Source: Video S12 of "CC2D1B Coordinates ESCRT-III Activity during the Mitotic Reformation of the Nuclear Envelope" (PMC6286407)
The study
The authors ask what CC2D1B, a protein that binds ESCRT-III membrane-remodelling proteins, does when the nuclear envelope is rebuilt after mitosis in cultured cells.

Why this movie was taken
It compares two forms of CC2D1B in dividing HCT116 cells (human colon cancer line) that, according to the text, lack their own CC2D1B. The cells stably express GFP-CC2D1B (taken to be green) and CHMP2A-L-mCherry (taken to be red), an ESCRT-III subunit on a flexible linker; where both signals overlap, the image looks yellow to orange. Two clips play one after the other, labelled in the frames: first GFP-CC2D1B Wt (normal), then, from about 5 s of playback, GFP-CC2D1B C2M, a triple mutant (R721A, K734A, K736A) designed to disrupt the putative phosphoinositide-binding site of the C2 domain. Spinning disk confocal, one image every 15 s. DNA and membranes have no marker. No clock or scale bar is visible in the frames shown.

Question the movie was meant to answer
Is the timing or location of CHMP2A signal in dividing cells the same or different with the normal and the mutant CC2D1B?

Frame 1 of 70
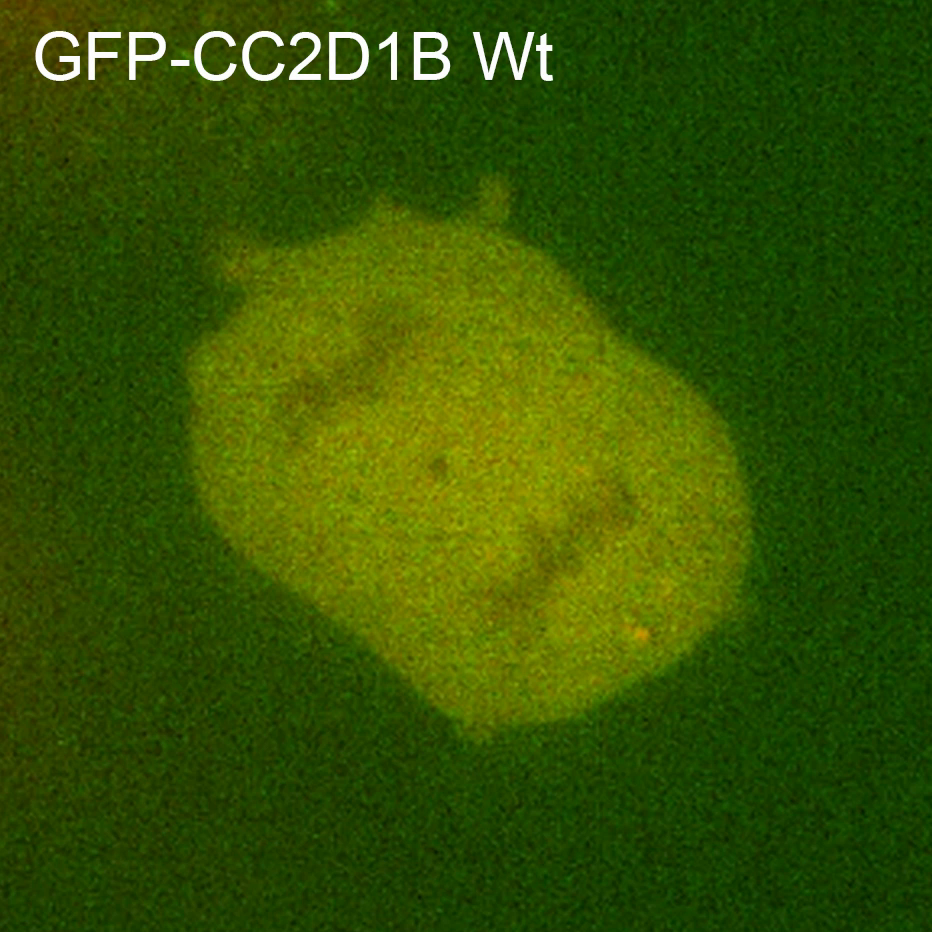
This HCT116 cell is in anaphase: it has pulled its sister chromosomes apart and must now enclose each set in a new nuclear envelope. DNA is unlabelled, but the two parallel dark bands are almost certainly the chromosome masses, which exclude both cytosolic proteins. The cell has elongated along the spindle axis and is at most faintly indented between the bands, so cytokinesis has barely begun, while small protrusions at its surface suggest an active cortex.

From other work, ER membranes spread over anaphase chromatin, leaving holes where spindle microtubules pass through. ESCRT-III subunits, including CHMP2A, then assemble there briefly to help seal the holes, and VPS4 disassembles them. CC2D1B binds ESCRT-III proteins and could control when or where they polymerise. The experiment asks whether this control needs the C2 domain's putative phosphoinositide-binding site, by comparing normal and mutant protein.

For now, normal CC2D1B and CHMP2A are both spread through the cytoplasm, with no enrichment around either chromosome mass, consistent with a soluble pool before recruitment. One CHMP2A-rich spot lies on the poleward side of one mass, away from the chromatin; it is perhaps an endosome or a small aggregate. This frame therefore gives a pre-assembly baseline.

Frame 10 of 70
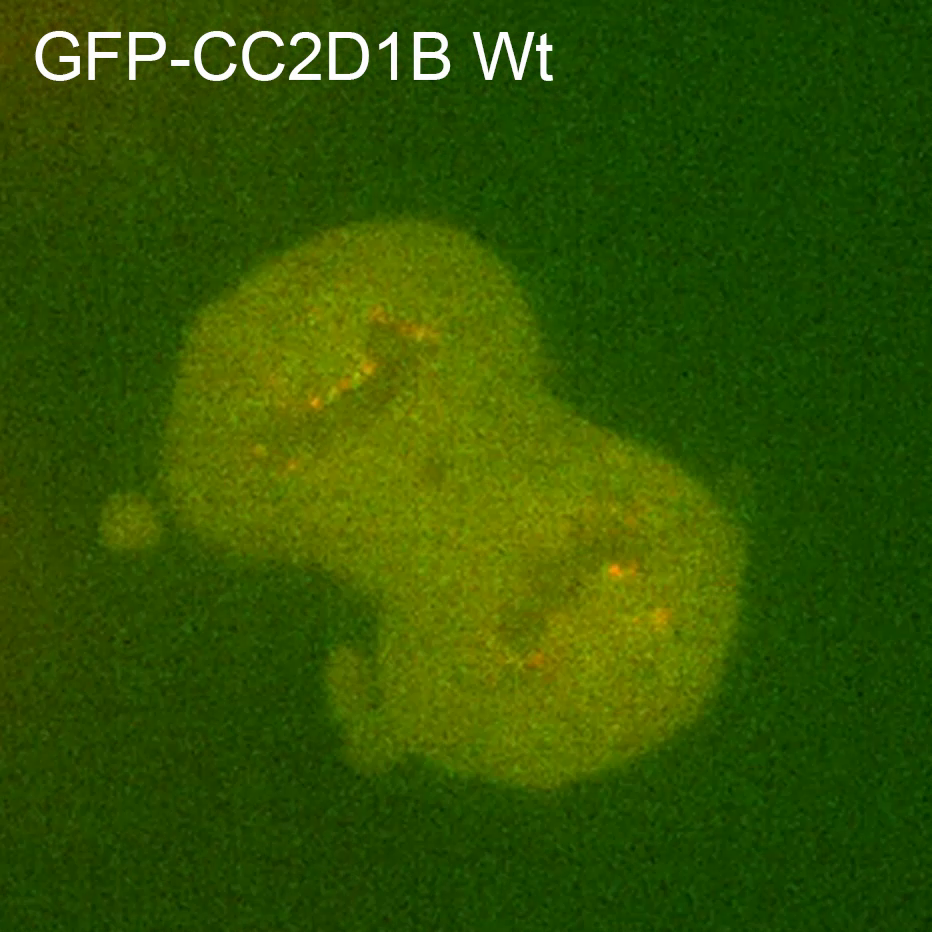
The cell has begun recruiting ESCRT-III to its re-forming nuclear envelopes. CHMP2A, diffuse at the start, first collects as a few foci near both chromosome masses about midway through the interval, then builds into a beaded row along one mass and sparser clusters at the other. The near-simultaneous start suggests a shared cell-cycle cue.

The foci favour the poleward face, where spindle microtubules reach the chromatin, fitting assembly at discrete holes rather than uniform coating of the membrane. Sealing itself cannot be seen without a membrane or leakage marker. Some foci also contain normal CC2D1B, notably in the beaded row, although most of it remains cytosolic; this suggests that the two proteins meet at the envelope, but not which arrives first. A few CHMP2A spots lie away from the chromatin and may be endosomal.

Meanwhile the cleavage furrow, already indenting before the foci appeared, has deepened, and the cortex is blebbing, consistent with actomyosin contraction. Envelope assembly therefore starts well before the daughters separate.

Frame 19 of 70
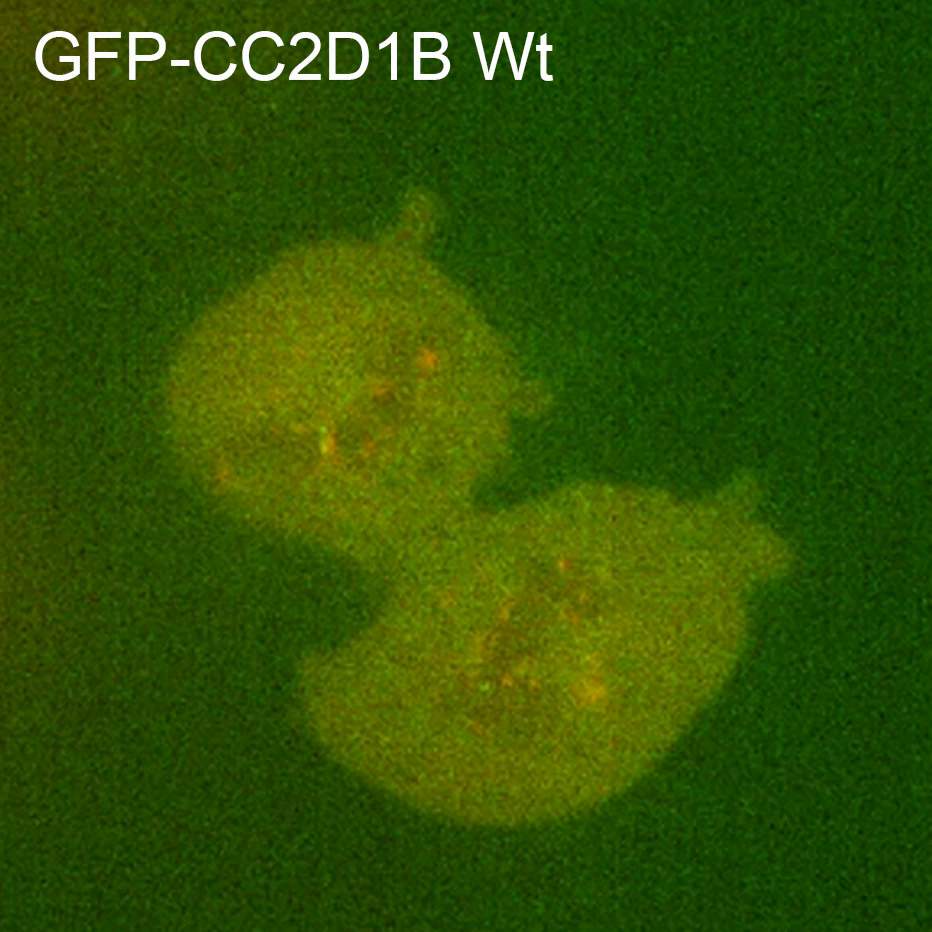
The cell is moving from building ESCRT-III assemblies at its new nuclear envelopes to dismantling them. CHMP2A foci along the first daughter's chromatin stay strong for roughly the first half of the interval, then break into separate, dimmer spots. In the other daughter they spread from the poleward face to the chromatin ends and the side facing the furrow, and thin out late. This suggests that assembly sites also arise on the midzone-facing envelope, so the earlier poleward bias was only an early phase.

Because the cytosolic CHMP2A signal fades by less than a tenth, bleaching alone is unlikely to explain the loss. VPS4-driven disassembly is the probable cause, though foci may also leave the focal plane. Normal CC2D1B marks many of the brightest foci in both daughters while they are strong, then becomes hard to see on them by the end, as CHMP2A itself weakens.

A larger body containing both proteins gathers poleward of the second daughter's chromatin, stays bright for most of the interval and dims only at its end. It is perhaps an endosome cluster near the centrosome, not envelope.

Meanwhile the furrow narrows to about a third of the daughters' width, so a cytoplasmic connection remains and this CHMP2A wave is declining before abscission.

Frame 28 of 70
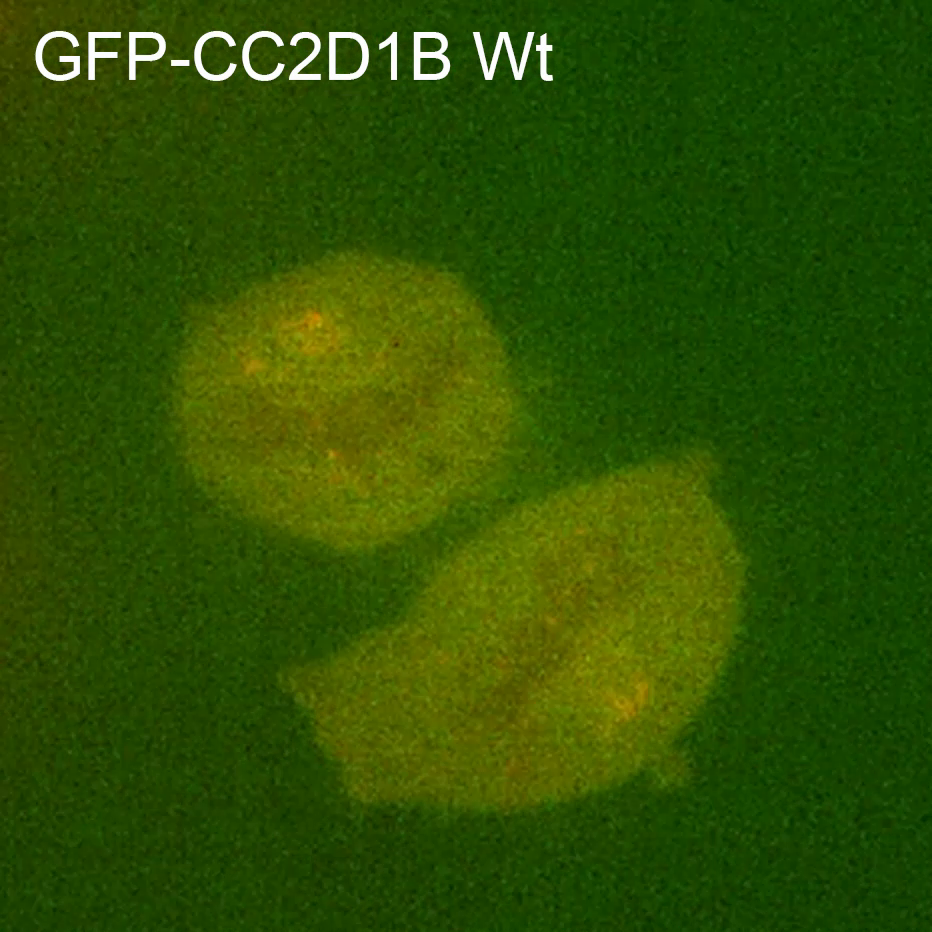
The cell is ending its ESCRT-III wave at the new envelopes. CHMP2A foci around both chromatin masses thin out together over the first half of the interval and are almost gone by its end; the second daughter's row of small foci clears first, while the first daughter keeps one or two spots at its chromatin edge almost to the last exposure. At 15 s per exposure the wave lasts roughly five minutes with normal CC2D1B, the reference for the mutant. Loss of foci fits disassembly after sealing, but does not show that the holes are closed.

CHMP2A does not disappear everywhere: the poleward cluster in the second daughter persists and brightens again, and a similar one gathers in the first. Their position and longer lifetime suggest endosomes collecting near each centrosome, with ESCRT-III working separately from the envelope.

The furrow has closed to a gap in this plane. Abscission has probably not occurred, since a thin bridge could lie out of focus. The second daughter is becoming angular, perhaps starting to respread.

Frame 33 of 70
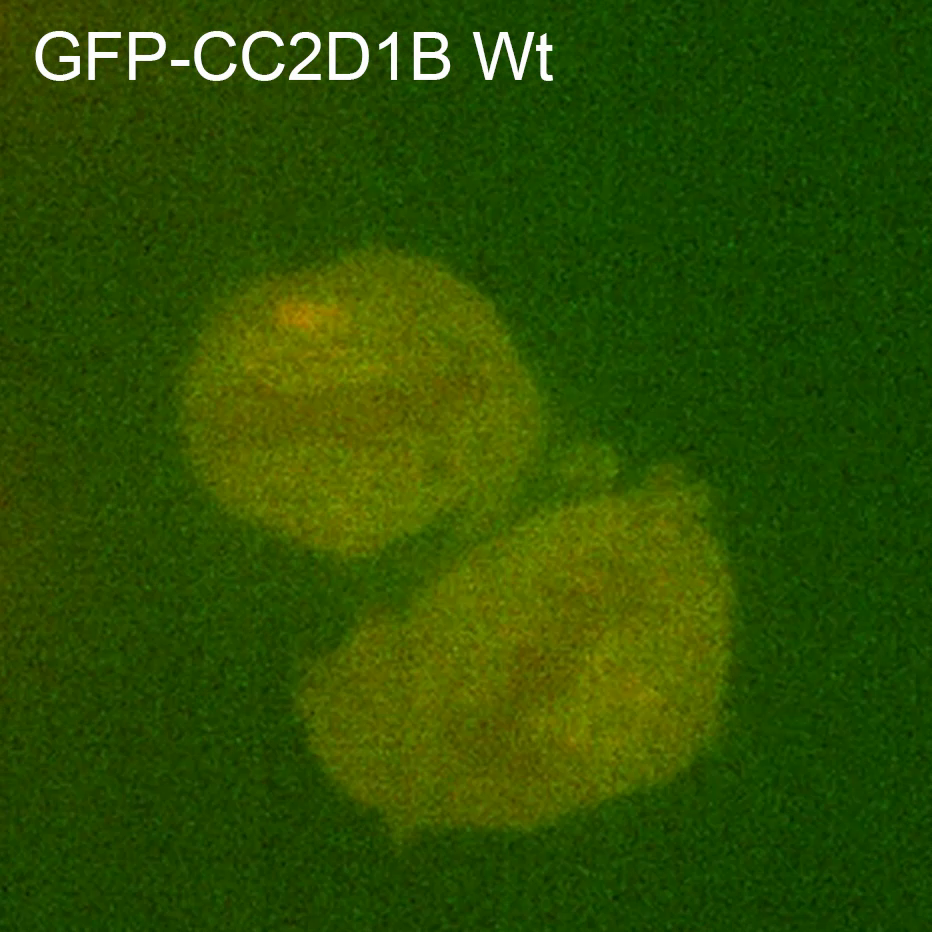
The daughters have largely left the envelope-assembly phase: CHMP2A does not build a second row of foci around either chromatin mass, and only occasional faint spots remain. The chromatin still appears as dark bands excluding both proteins, so neither visibly accumulates in the new nuclei, although exclusion alone cannot show that the envelopes are sealed.

CHMP2A outside the envelope follows a different schedule. In the first daughter, scattered poleward spots merge into one compact cluster, fitting dynein-driven gathering of endosomes near the centrosome, though no organelle marker confirms this. The second daughter's cluster shifts and changes shape but stays bright until it drops sharply in the last frame. That is abrupt compared with the gradual envelope decline, so it may have left the focal plane.

The second daughter pushes out a poleward bleb and retracts it, then blebs beside the furrow, and its outline rounds. This weakens my respreading suggestion and favours continued cortical contractility.

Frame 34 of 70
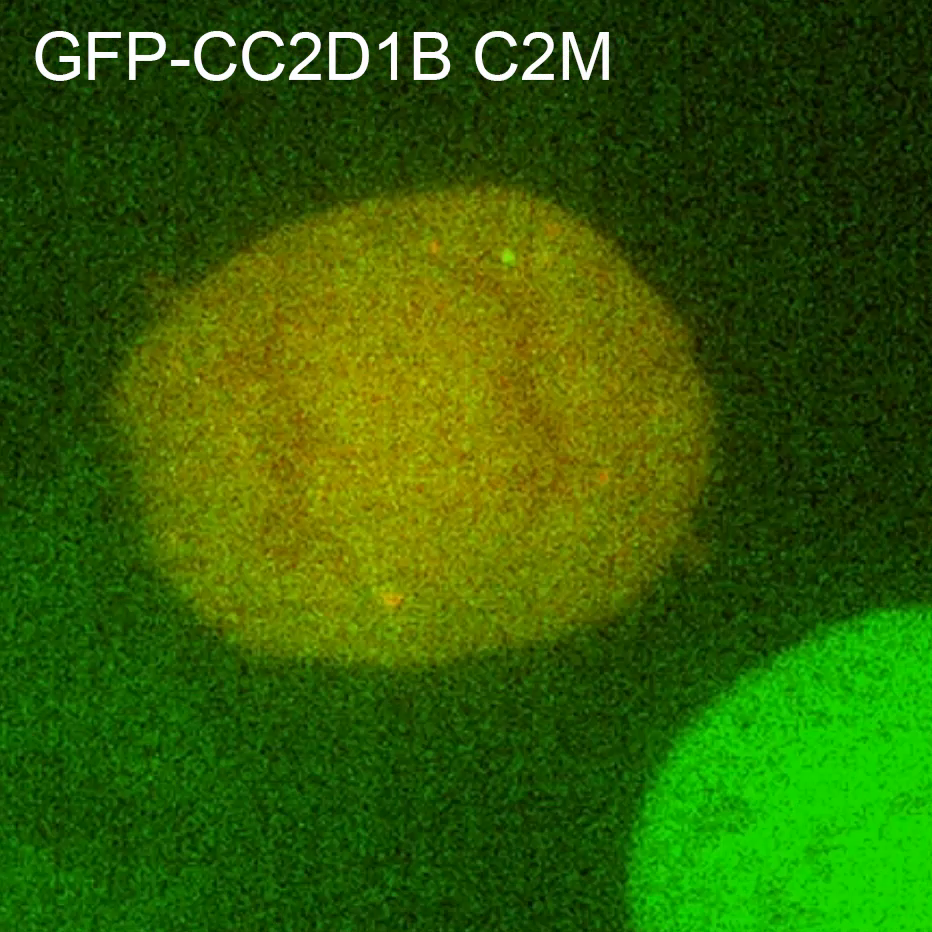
A different cell now begins the test: this HCT116 cell carries the C2M mutant and is also in anaphase, with two separated dark bands that are probably its chromosome masses. It is elongated along the spindle axis but has no clear furrow, so it is at about the same stage as the normal cell when its clip began, or slightly earlier. Anaphase onset was not seen, so furrow progress is the better clock for comparing the two.

Mutant CC2D1B and CHMP2A are both spread through the cytoplasm, with no row of foci along either chromatin mass. The mutation therefore causes no obvious early CHMP2A recruitment at this point. The few CHMP2A spots are scattered, probably endosomes or small aggregates, and one mutant CC2D1B spot has little CHMP2A.

A neighbouring cell contains far more GFP-CC2D1B, showing that expression varies widely between cells, so dose could also affect timing.

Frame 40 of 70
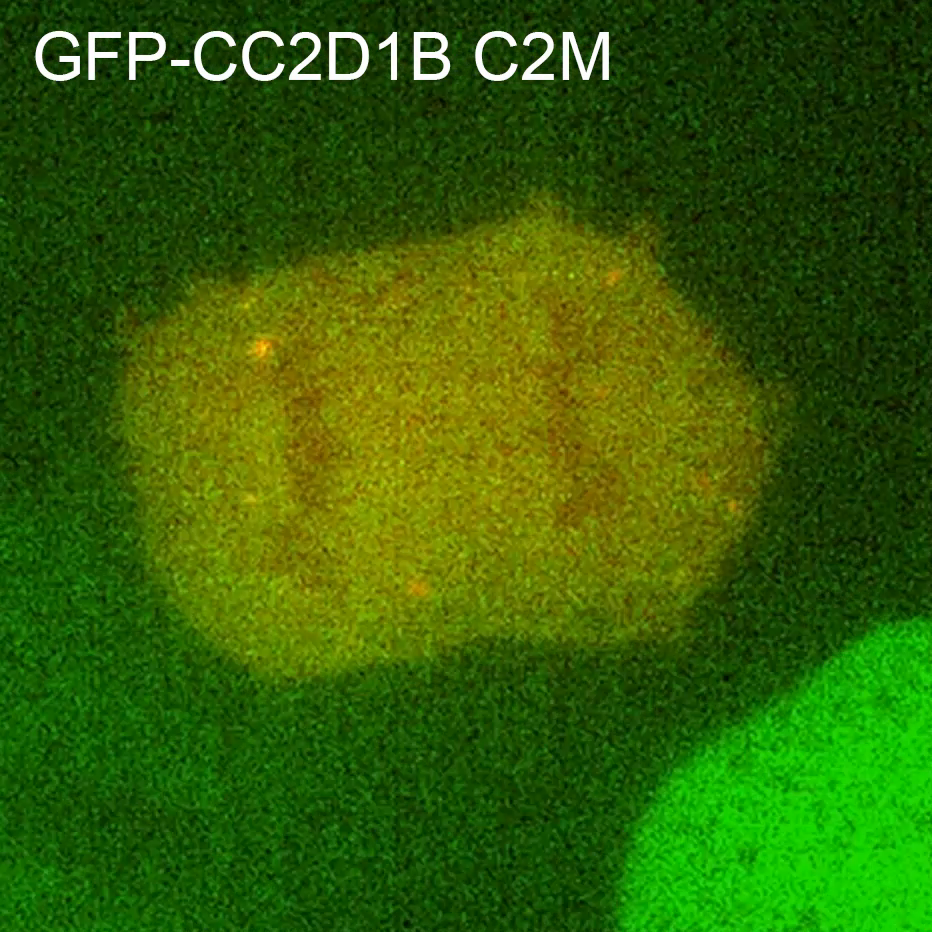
The mutant-expressing cell is moving from anaphase B into early cytokinesis, but has not clearly started the ESCRT-III wave at its envelopes. Its chromatin bands move slightly farther apart and the cell lengthens, fitting spindle elongation. Its sides flatten between the bands and one becomes slightly concave late in the interval, so the furrow is only starting, while protrusions sprout mainly over one future daughter as cortical contractility rises.

Mutant CC2D1B and CHMP2A stay mostly cytosolic, and neither chromatin mass gains a row of foci. Small CHMP2A spots come and go near the cortex, and one persists near the equator, away from chromatin; these are probably endosomes. Others matter more for timing: by mid-interval single small CHMP2A spots sit just poleward of each mass and recur there in the following exposures. In the last frame a brighter spot containing both proteins also sits beside one end of the first mass. Any of these could be a first envelope focus or a passing endosome.

The normal cell had no such spots hugging its chromatin before its furrow indented, although its clip shows only the last 45 s or so before that. No delay is evident here; a slightly early start at single sites cannot be ruled out, but a full early wave is absent.

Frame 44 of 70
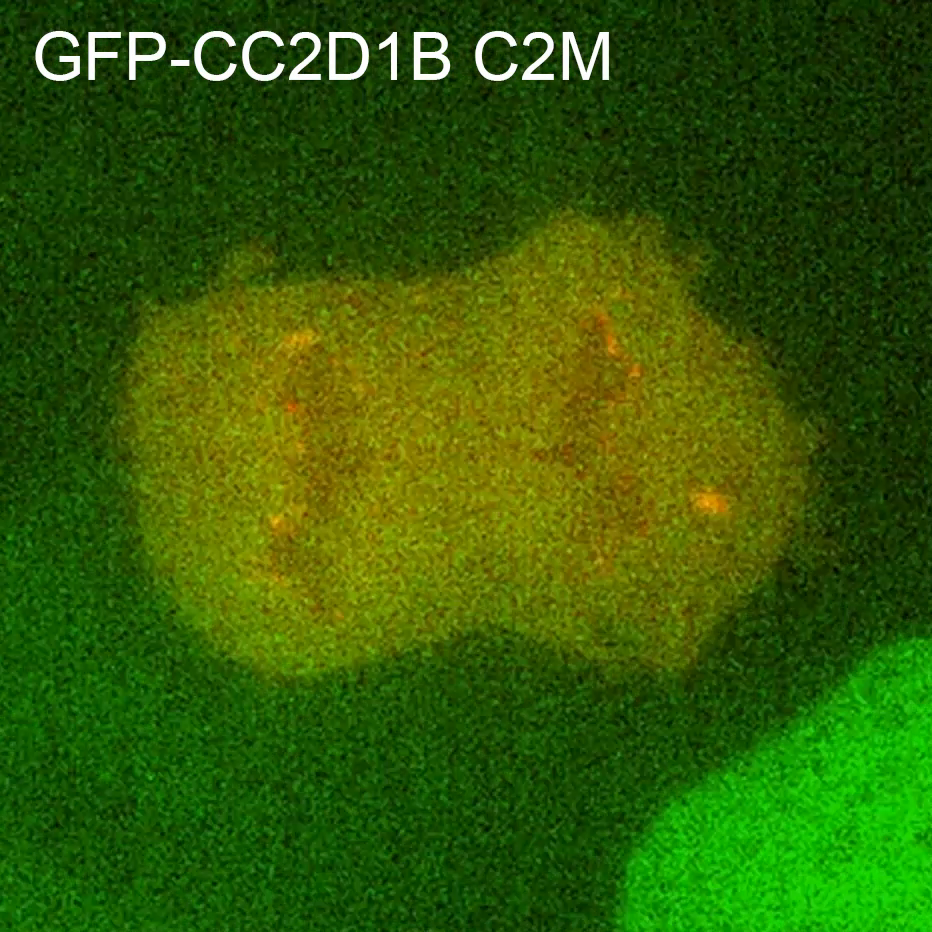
The mutant-expressing cell has now started its ESCRT-III wave, so an intact phosphoinositide-binding site in CC2D1B is not strictly required for CHMP2A to reach the re-forming envelopes. Only weak, scattered spots flank the chromatin at first. By late in the interval, CHMP2A forms a short line along the poleward edge of the second daughter's chromatin and separate foci along the first's, one of them where a single spot had sat since before the furrow indented. The poleward bias and near-simultaneous start match the normal cell.

The order matches too: the rows become clear when the furrow has narrowed to about 87% of the daughters' width, the same as in the normal cell. By that clock the main onset shows no obvious shift, though one cell per form cannot exclude a small one.

The mixed spot at the end of the first daughter's chromatin dims for one exposure, then a spot with both proteins is again present there, so it is more likely one persistent body than a brief signal. Elsewhere mutant CC2D1B is at most faint on the first daughter's foci, and the second daughter's line is mostly CHMP2A. This might reflect weaker mutant binding, or dim signal over cytosolic background.

Poleward of the second daughter's chromatin, another body containing both proteins elongates, then becomes compact and bright, probably endosomes gathering near the centrosome.

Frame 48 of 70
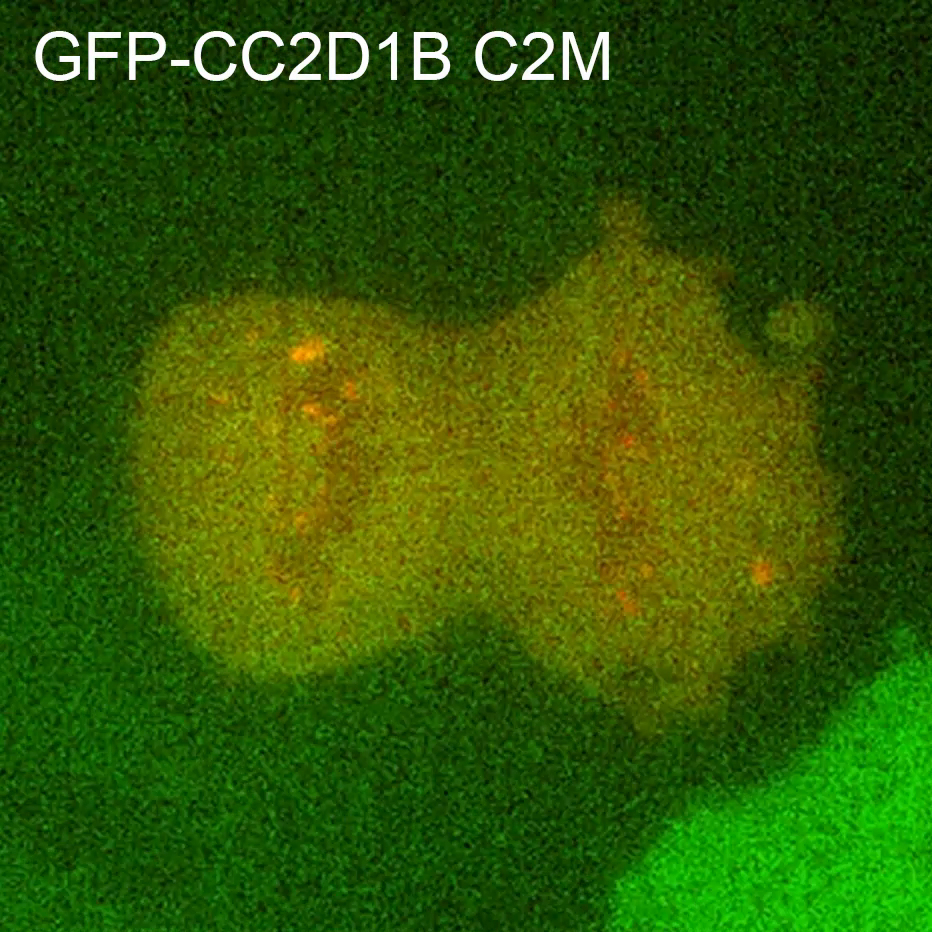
The mutant-expressing cell is sustaining its ESCRT-III wave and spreading it around both new envelopes. In the first daughter, CHMP2A foci line much of the poleward face, and a few flank the chromatin end and its furrow-facing side. In the second, the short line breaks into smaller foci spread along the chromatin and toward its other end. This repeats the normal cell's move beyond an early poleward bias, so the mutation does not confine assembly to one face.

Mutant CC2D1B is clearest in the mixed spot at one end of the first daughter's chromatin, which brightens through the interval. Because a spot stood there before the rows formed and is much larger and brighter than its neighbours, it is probably a body beside the envelope rather than an envelope focus. The foci that line the chromatin are mostly CHMP2A in both daughters, so this interval gives little evidence that the mutant joins envelope assemblies. The foci look sparser than the normal cell's beaded row, but expression or focal plane could explain that.

The poleward body in the second daughter dims, then brightens again, probably by crossing the focal plane. Meanwhile the furrow deepens on both sides and the second daughter blebs vigorously.

